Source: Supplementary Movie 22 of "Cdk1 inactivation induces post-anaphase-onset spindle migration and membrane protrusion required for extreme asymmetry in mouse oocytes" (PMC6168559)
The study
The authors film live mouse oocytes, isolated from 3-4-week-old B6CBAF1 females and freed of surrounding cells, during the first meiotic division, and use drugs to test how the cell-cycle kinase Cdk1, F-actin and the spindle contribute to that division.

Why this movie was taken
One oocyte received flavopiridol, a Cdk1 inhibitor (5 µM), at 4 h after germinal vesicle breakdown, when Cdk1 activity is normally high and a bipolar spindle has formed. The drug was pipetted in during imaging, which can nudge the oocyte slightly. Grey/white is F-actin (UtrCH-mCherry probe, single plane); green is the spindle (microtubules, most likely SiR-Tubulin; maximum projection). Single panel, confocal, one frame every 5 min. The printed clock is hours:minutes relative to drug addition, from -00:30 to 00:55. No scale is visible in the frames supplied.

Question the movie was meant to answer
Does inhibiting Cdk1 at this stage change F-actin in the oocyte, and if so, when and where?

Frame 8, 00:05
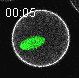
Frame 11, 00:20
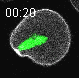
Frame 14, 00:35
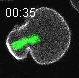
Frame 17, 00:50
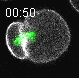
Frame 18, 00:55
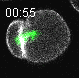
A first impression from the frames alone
The partition moves outward along a spindle of nearly constant length while the lobe flattens. Seen in frames: between 00:45 and 00:55 the microtubule array keeps about the same total length, but its share on the lobe side falls from a little over half to about a quarter. The inner spindle end stays roughly fixed relative to the far oocyte cortex, and the lobe's outer cortex barely moves. The F-actin wall, including its base on the first-furrowing flank, shifts outward. The lobe becomes narrower but slightly taller along the wall, so it flattens rather than simply shrinking. Inference: the cleavage plane is not locked to the spindle middle, perhaps because an early division with unseparated chromosomes builds no firm midzone anchor. This could return spindle, and possibly chromosomes, to the oocyte. Tilt of the lobe out of the single actin plane remains a serious alternative.

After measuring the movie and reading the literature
Actin wall shifts outward; cause not settled
In one mouse oocyte pushed into early division, the actin wall in front of the budding lobe shifts outward over ten minutes, but the wall is seen in one focal plane and the spindle in a projection of many, so the movie cannot tell a tilting lobe from a receding one or from a wall sliding along the spindle.

The test that would decide this, an actin z-stack through the lobe, cannot be run on this movie, and indirect tests are mixed. What follows concerns one oocyte and three frames.

When Cdk1 is blocked four hours into meiosis, this oocyte pushes out a lobe around half of its spindle, and by 00:40 an actin wall crosses the spindle near its middle. From 00:45 to 00:55 the wall shifts about 5.5 pixels outward along the spindle axis, while the lobe's outer cortex and the oocyte's far cortex stay within a pixel. It moves at every height measured, base included, without stage drift. Spindle length holds at about 25 pixels. The lobe-side share of spindle area falls from 57% to 24%, and the lobe flattens. One correction: the spindle also slips about 3 pixels inward.

The cause is not settled. These movies combine a maximum projection of the spindle with a single plane of actin, so wall position along the spindle is not a three-dimensional measurement. Tilt is the likeliest single account (about 45%, inferred). Pooled actin haze rises on the oocyte side of the wall, and the lobe's axis turns. In Movie 10, the one opened movie with the same treatment, the lobe flattens and rolls over the oocyte in projection, while a thin neck separates two chromosome masses. Two results speak against tilt: the haze is absent from the lower rows, where the wall also moves, and the outer lobe cortex grows sharper rather than broader.

Partial recession is close behind (about 33%). The lobe section loses roughly what the oocyte section gains. The authors saw recession in 4 of 4 oocytes whose spindle collapsed before division finished (Movie 20). Here the spindle persists and the lobe's outer edge stays put.

The first reader's idea, a wall free to slide because no midzone anchors it, is untested. None of five other movies repeats it, although only one has actin and it ends too early. In Movie 11 the constriction stays on the chromosomes; in Movie 19 most spindle signal ends up in the lobe. Bright actin hides the spindle waist in the decisive frames.

The source paper's figures of this experiment stop at 00:20, and its legend concerns cytoplasmic actin. Related papers place the furrow at the midzone but do not describe a formed wall moving, in the passages read. I score the share change as probably geometric, without a majority for any one cause. Re-slicing the original actin stack along the spindle would decide it.

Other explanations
1. Partial recession or flattening of the lobe, cytoplasm and spindle moving back into the oocyte (about 33%). For: the lobe section loses 133 px and the oocyte section gains 103; the spindle moves 3 px inward; outer cortex and lower wall stay sharp. The paper reports protrusions receding in 4 of 4 oocytes whose spindle collapsed before division finished, after flavopiridol at 2-3 h (Movie 20; Supplementary Fig. 8c). Against: the lobe's outer cortex does not move inward, the spindle has not collapsed by 00:55, and 2D area conservation also fits tilt.

2. A true slide of the wall along the spindle for lack of a midzone anchor, as the first reader proposed (about 17%). For: the in-plane numbers. Against: 0 of 5 movies repeat it. In Movie 11 the constriction stays on the unseparated chromosomes; in Movie 19 most green ends up on the lobe side. No midzone, chromosome or 3D data exist for this oocyte, so the mechanism is untested.

3. Saturation, drift or segmentation alone (about 5%). Neighbour drift is at most 0.3 px and the wall moves at every row measured, but saturation does affect the green shares.

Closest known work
- PMC6168559 (opened; source paper, nearest). Same: early protrusion with unseparated chromosomes caught in the furrow, and protrusions that recede. Differs: recession there goes with spindle collapse before division is complete, and no wall position is given in the passages read. Left as new: only the in-plane outward shift of a formed actin wall beside a persistent spindle, in one oocyte.
- PMC7341875 (opened, passages). In controls the furrow ingresses very close to the middle of the midzone. Differs: normal or Nampt-depleted anaphase; no later wall movement in the passages read.
- PMC3179692 (opened, passages). One-sided furrow and cap protrusion rotate the spindle before bilateral furrowing. Differs: second meiosis, no Cdk1 inhibitor, rotation before the wall.
- PMC3878103 and PMC7571700: not opened, search openings only; MKlp2 inhibition and C. elegans CLASP affecting polar body extrusion.

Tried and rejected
- Stage drift: rejected, at most 0.3 px.
- Spindle waist relative to the wall in frames 17-18, to separate tilt from sliding: failed, bright actin hides green.
- Cortex sharpness as a tilt test: against tilt for the outer lobe cortex (2.4 -> 1.4 px) and neutral for the lower wall. Saturation limits these widths.
- Haze by row band: present only at upper and spindle rows, so weaker evidence for tilt than the pooled value.
- Far-cortex radius as a focus test: small fall (28.8 to 28.3 px right, 28.8 to 27.3 lower right), inconclusive.
- Lobe cortex dimming (221 -> 139): not used as evidence, since bleaching or actin loss gives the same.
- Control Movie 21: its lobe is out of the actin plane and it ends early.
- Six literature searches found no direct match.

